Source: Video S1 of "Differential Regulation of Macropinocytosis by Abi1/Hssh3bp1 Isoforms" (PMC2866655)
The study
The authors use LNCaP cells, a human prostate cancer line with very low endogenous Abi1, to study how Abi1, a component of the actin-regulating Wave 2 complex, relates to macropinocytosis (bulk uptake of fluid). Uptake is followed with Alexa Fluor 647, a water-soluble dye described as not permeating the plasma membrane, using live confocal microscopy and flow cytometry.

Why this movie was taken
It is part of the basic description of the uptake assay. Living LNCaP cells (no transfection is mentioned) were incubated for 1 h with 25 µM Alexa Fluor 647 and filmed with the dye still in the medium. Single panel: merged DIC (grey) and Alexa Fluor 647; the dye appears to be shown in blue, though the paper does not state the colour. The printed clock runs from 0 to 1123 s over 66 frames (about 17 s apart if evenly spaced). No scale bar is visible in the frames supplied.

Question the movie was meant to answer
Where is the dye signal relative to the cell and to structures visible in DIC, and does this change with time?

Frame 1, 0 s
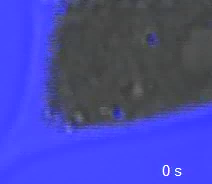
An LNCaP prostate cancer cell sits in medium containing Alexa Fluor 647, a water-soluble dye that should not cross its plasma membrane, so the dye marks extracellular fluid and any compartment that has enclosed some. In macropinocytosis as known from other cells, Rac activates the Wave complex, of which Abi1 is a part. The complex drives Arp2/3 to build branched actin, which pushes out membrane ruffles, and some of these fold back and fuse, sealing medium into macropinosomes. These then move inward, shrink and mature toward late endosomes and lysosomes. LNCaP cells have very little Abi1, so the assay asks what fluid uptake they manage and where the cargo goes.

After an hour of loading, the membrane is still holding back the dye: the medium is filled with it while the thick cell body stays dark. The cell reaches beyond that dark area, because DIC shows a thin rim along both margins and the base of a tapering extension at the corner; medium probably shares the optical section there, so dye in this zone cannot be assigned to inside or outside. The cell body holds two discrete dye-filled compartments, one just inside its border and one deeper, probably macropinosomes of different ages, and each coincides with a body that is dark in DIC. A single section cannot exclude that the peripheral one is still an infolding open to the medium. Granules that are bright in DIC carry no clear dye, so not every organelle has received fluid cargo.

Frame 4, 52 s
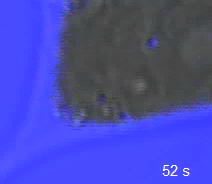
The cell is rearranging its peripheral vesicles within seconds, while its deeper dye-filled compartment barely moves. That compartment keeps its dye and coincides with a DIC-dark body, as expected of a sealed, fluid-filled macropinosome.

Near the margin, the dye-filled compartment first shifts slightly inward, then by 34 s touches the border where the thick cell body gives way to the thin, dye-overlapped rim, and is dimmer by 52 s. Its DIC body persists there. A second DIC-dark body lies against it at 17 s with little dye; by 34 s the two are clearly apart, the second one deeper, and at 52 s it carries a weak signal. Two vesicles may have parted, one going inward and one outward, perhaps by motor transport, but bodies drifting through the focal plane would look similar, so neither fission nor new uptake is established. The dimming could likewise be focal drift or fluid returning to the medium, and the DIC cell edge lies farther out than the dye border, so contact with the plasma membrane is not shown.

One side of the cell retracts modestly in both dye border and DIC outline while the deeper compartment stays put, so its edge is mobile, though no ruffle is seen closing.

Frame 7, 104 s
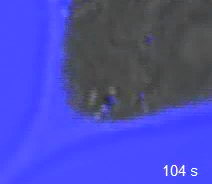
The cell is drawing fluid-filled vesicles away from its margin while the margin itself retracts. The compartment lying against the edge at 52 s has separated from it by 69 s and is farther inside by 104 s, dim but still carrying dye. This favours a sealed macropinosome over an infolding open to the medium, and makes loss of its contents at 52 s less likely. Motor transport or cortical actin flow could carry it, but neither is labelled.

The neighbouring DIC body gains dye signal by 69 s, and at 86 s two strongly filled compartments touch there. By 104 s one remains clear and the other is fainter, nearer the edge. Fresh uptake, contact between vesicles or movement through the focal plane could each explain this; fusion is not established.

The deeper compartment, which had held its signal until 52 s, is dimmer by 69 s and stays so. Shrinkage or focal drift is possible. The surrounding cytoplasm stays dark, so the dye shows no sign of leaking into it.

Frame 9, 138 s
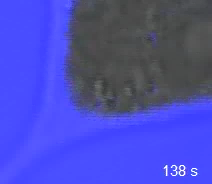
The cell margin keeps retracting modestly, and the vesicles near it shift inward with it. The vesicle that had left the edge by 104 s still carries dye at about the same depth from the retreating border, but it slides along the margin, away from the corner, farther than the side margin moves. Passive carriage with the cell periphery can explain its constant depth but probably not the slide, so some active transport or cortical flow remains plausible.

The strongest compartment near the margin moves slightly inward by 121 s with its dye, then loses nearly all its signal by 138 s, although DIC bodies remain there. It may have slipped out of the thin confocal section while DIC, which samples a thicker slice, still detects it. Emptying into the medium is possible but not seen, and no inward spread of dye suggests rupture. Beside it, a small, weakly filled compartment persists near the edge.

The deeper compartment still holds dye, so its dimming at 69 s was not the start of steady loss.

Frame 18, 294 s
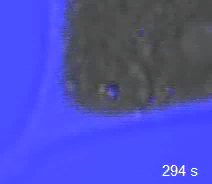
The cell still has fluid-filled vesicles at its periphery, and one of them travels outward. A dye-filled, DIC-dark vesicle appears well inside the cell body at 155 s, perhaps the one that had left the margin earlier, then moves toward the neighbouring margin and more than halves its distance to the dye border by 294 s. Its dye almost disappears at 190 s while its DIC body persists, and returns at 207 s. Signal loss here therefore need not mean lost cargo; movement relative to the thin optical section is the simplest reading.

Near the corner, dye is strong again by 155 s in a compartment that becomes elongated by 173 s, which makes focal drift more plausible than emptying for the loss at 138 s; new uptake remains possible because no ruffle is seen closing. Several vesicles touch there at 242 s, and by 294 s one rounded body remains. That fits homotypic fusion, known for macropinosomes in EGF-stimulated A431 cells [PMC514490], but companions leaving the focal plane would look the same.

A second vesicle is visible along the neighbouring margin from 190 s, and the two lie near the border by 294 s. The deeper compartment shifts slightly and dims, perhaps from shrinkage or focus. The side margin stops retracting by about 190 s and re-advances slightly from about 260 s, while the cytoplasm remains dark.

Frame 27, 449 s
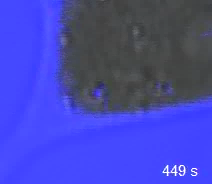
The cell keeps a small pool of fluid-filled vesicles moving near its margin, and they repeatedly touch and separate without building one larger compartment. The rounded body at the corner gives way to three separate, unevenly filled bodies by 312 s, so the fusion suggested at 294 s now looks unlikely; overlap or focal movement explains it better. Along the neighbouring margin, two dye-bearing vesicles move slightly inward by 380 s, touch at 397 s and look like one at 415–432 s, but two are visible again at 449 s. Brief docking or passage above one another is probable, although fusion and fission cannot be excluded.

The corner signal fades at 397–415 s and is strong again from 432 s, which fits vesicles crossing the optical section better than steady emptying. At 449 s a faint dye streak links this group toward the edge, perhaps a tubule or infolding, but it is too brief to call uptake.

The deeper compartment is last seen with dye at 346 s, when its DIC-dark body has also become faint and a bright, dye-free granule lies against it. From 363 s only bright granules remain there, so the compartment itself has probably left the section or become too small to resolve. Osmotic shrinkage alone raises dye concentration in macrophage macropinosomes [PMC9203271], and no such rise is seen. The side margin continues its slight re-advance to about 430 s.

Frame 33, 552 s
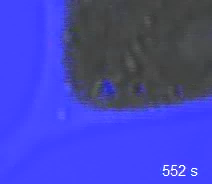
The cell remodels its corner macropinosome cluster, which ends as one large, dye-filled compartment. The mixed cluster spreads into a row of touching bodies by 484–501 s, then draws together into one strong signal by 535 s and a rounder DIC-visible body by 552 s. This sequence is a better candidate for homotypic fusion than the contact at 294 s. Rotation of a stacked row or departure from the focal plane could still mimic it, so persistence is the test.

A separate dye-bearing vesicle appears alongside at 535 s. It may have left the row or arrived from the two vesicles farther along the margin, which part at 466 s and then flicker in signal.

The dye streak seen at 449 s has gone by 466 s, giving no further support to an open infolding. Dye-free granules align nearby, so fluid cargo remains confined to some organelles. The corner rounds and retracts, and the side margin stops re-advancing, while the vesicles stay inside.

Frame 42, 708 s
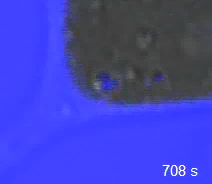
The cell gathers its fluid-filled vesicles into two loose groups, where they dock and rearrange without settling into one compartment. The corner compartment fails the persistence test set at 552 s: it is already uneven at 570 s, is lobed by 587–604 s and ends as two touching dye-bearing lobes, so clustering or incomplete fusion now fits better than a completed merger. A weaker vesicle appears beside it by 621 s and touches it by 691 s. Budding from the compartment or movement into the optical section could each explain that vesicle.

Farther along the margin, two vesicles converge by 587 s, stack end to end at 604 s and look like one elongated body at 621 s, but two separate, dye-bearing bodies stand side by side at 638 s. They look stacked or overlapping again at 656–691 s and are two once more at 708 s. Such repeated resolution argues for docking rather than fusion. This pair ends deeper relative to the cell edge, whereas the corner group mostly keeps pace with its retracting, rounding corner. Motor transport is therefore more plausible for the pair, although its driver is unlabelled. A deeper, DIC-bright body stands out from 656 s without dye, and the cytoplasm remains dark.

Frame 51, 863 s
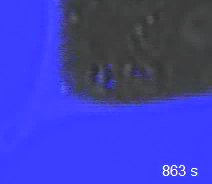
The cell keeps its fluid cargo in separate vesicles that pack together and come apart, while the corner of the cell begins to spread outward again near the end. The two corner lobes draw into an elongated mass by 759 s and look like one rounded, dye-filled body at 777–794 s. DIC still shows a fainter second body beside the main one at 794 s, distinct bodies reappear in the dye by 811 s, and at 828–846 s they lie around a bright, dye-free granule. This fits docking or overlap within the optical section better than lasting fusion, though rapid fission is possible.

The side margin holds its retracted position until about 830 s, then advances in both dye border and DIC outline, so the cell edge itself is moving. The vesicles do not go forward with it and end farther from its tip. This weakens the earlier view that they simply follow the margin; actin-driven protrusion is probable, but no ruffle closure is seen. The neighbouring pair looks merged at 725–759 s, then shifts toward the corner group and shows two bodies again by 828 s. Deeper DIC-bright granules move apart in a loose line without dye, perhaps along microtubules, and the cytoplasm still excludes dye.

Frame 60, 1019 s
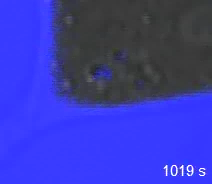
The cell brings its two vesicle groups together, then sorts them again, so one strongly filled compartment sits near the corner with weaker vesicles apart from it. By 898 s the neighbouring pair seems to have joined the corner group in a chain, in which DIC still resolves several separate dark bodies, so the vesicles are docked, not fused. The chain bends by 915 s into an arch around dye-free granules and breaks up by 932 s. It re-forms by 1001 s and compacts into a rounded body by 1019 s, but earlier rounded bodies soon proved lobed, so fusion stays unproven.

One vesicle is separate on the deeper side by 949 s, as a clear DIC-dark body, and remains dimly filled. Another moves from the group toward the corner edge at 898–949 s, and a dye-bearing, DIC-dark body is again close to that edge at 984–1001 s, then absent by 1019 s. It is probably the same vesicle shuttling between group and edge, which makes fresh uptake at 1001 s less likely; rejoining the cluster, release or defocus could explain its loss. Traffic therefore runs both ways, probably along the cytoskeleton. The side margin keeps advancing, leaving the vesicles farther behind, and the cytoplasm stays dark.

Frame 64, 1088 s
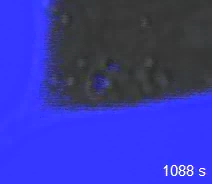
The cell spreads its corner outward while moving its two dye-filled compartments toward the cell margin, so traffic here runs outward as well as inward. The strong compartment becomes elongated and lobed at 1054 s, then is compact again and closer to the nearest margin at 1071 s, which argues against a settled, single fused vesicle since 1019 s. The weaker vesicle, which had separated toward the deeper cytoplasm, comes back and ends close beside it, still distinct. That return fits reversible, probably cytoskeleton-based transport better than steady maturation inward.

The third vesicle, along the neighbouring margin, fades, regains signal nearer the edge at 1054–1071 s and lacks visible dye by 1088 s, though DIC bodies remain nearby. Defocus is likely, given this flicker; release to the medium is not shown.

The advancing corner margin mixes dye with cell contrast, probably because it is thin enough for medium to share the optical section. No ruffle is seen closing there, the granules nearby lack clear dye, and the cytoplasm stays dark.

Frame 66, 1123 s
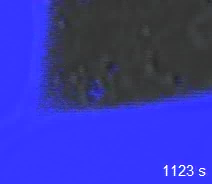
The cell keeps reshaping its main dye-filled compartment as this moves closer to the nearest margin. At 1106 s it resolves into a strong elongated body and a weaker one alongside; by 1123 s they look like a single irregular body, although DIC relief there is still broken into several parts. That makes the compact shape at 1088 s probably a cluster of docked vesicles, although rapid fission and re-fusion remain possible. The companion vesicle stays distinct and nearly stationary, so neighbouring vesicles are moved independently.

Farther along the margin, a DIC-dark body without clear dye at 1106 s carries a weak signal at 1123 s. It was already present in DIC, so a vesicle returning to the optical section is more likely than fresh uptake; it may be the one that faded by 1088 s, or another.

The corner continues to spread, its thin edge still mixing with medium signal. The cytoplasm remains dark to the end, so fluid cargo stays in a subset of DIC-visible vesicles, as expected of macropinosomes, with no sustained inward progression or sealing event seen.

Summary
The LNCaP cell keeps Alexa Fluor 647 out of its cytoplasm and carries it in a few discrete compartments, probably macropinosomes sealed during the hour of loading or later. In other cells, Rac and Wave-driven actin ruffles form such vesicles, but no ruffle closes visibly here. At 0 s the dye lies in one vesicle near the margin and one deeper. The side margin retracts until about 190 s, while peripheral vesicles shift inward. From 155 to 294 s one vesicle travels outward toward the margin. From 173 to 863 s the vesicles near the corner repeatedly cluster, look merged and separate again; the rounded compartment at 552 s is lobed by 587–604 s. The deeper compartment is last seen at 346 s. From about 830 s the corner spreads outward. The two vesicle groups meet in a chain of still distinct bodies by 898 s and sort again by 1019 s. The main compartment then moves toward the margin by 1071–1123 s, so traffic runs both ways, probably along the cytoskeleton.

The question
The movie answers this largely. Dye fills the medium and, inside the cell body, appears only in discrete bodies that mostly coincide with vesicles dark in DIC (0, 155, 552 and 1123 s). In the DIC-only companion movie of the same field, about four in five strong, isolated DIC-dark bodies carry dye, against about one in eight DIC-bright granules. Fluid-filled vacuoles differing in relief from denser organelles is plausible: in glioblastoma cells, most phase-lucent vacuoles take up a fluid tracer [PMC3118192]. The cytoplasm stays dark throughout, as expected if the dye enters in enclosed fluid and does not cross the membrane. The dye-free area is only the thick cell body; DIC shows a thin rim and extension beyond it, where medium signal hides any small vesicle. The pattern changes with time: vesicles move, cluster and gain or lose signal, but dye neither spreads into the cytoplasm nor progresses steadily inward. How the dye entered is not shown, and in a single section focal movement is hard to separate from uptake, emptying or fusion. One vesicle loses and regains dye at 190–207 s while its DIC body persists, so focal movement probably explains much of the flicker.

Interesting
First, vesicles look merged and then separate within tens of seconds (397–449, 604–638 and 777–811 s), and DIC resolves separate bodies inside the chain at 898 s. This could be docking or brief fusion and fission; I favour docking or overlap, with moderate confidence. Loading two dyes in sequence and imaging fast z-stacks would test for content mixing.

Second, the vesicles largely retreat with the margin at first, but are left behind as the corner spreads after about 830 s, and some move outward on their own (155–294 and 1019–1123 s). Cortical actin and motors may dominate at different times; confidence is low to moderate. Labelled actin and microtubules, with nocodazole or low-dose latrunculin, could separate them.

Third, the deeper compartment loses its dye and its DIC-dark body together by 363 s, and a bright, dye-free granule takes its place. Leaving the section is likely, with moderate confidence; shrinkage below resolution or recycling of fluid is possible, but osmotic shrinkage concentrates dye in macrophage macropinosomes [PMC9203271], which is not seen. Z-stacks with a dextran co-load and Rab5, Rab7 or LAMP1 markers, plus dye washout, would distinguish these and place the vesicle in the maturation pathway.

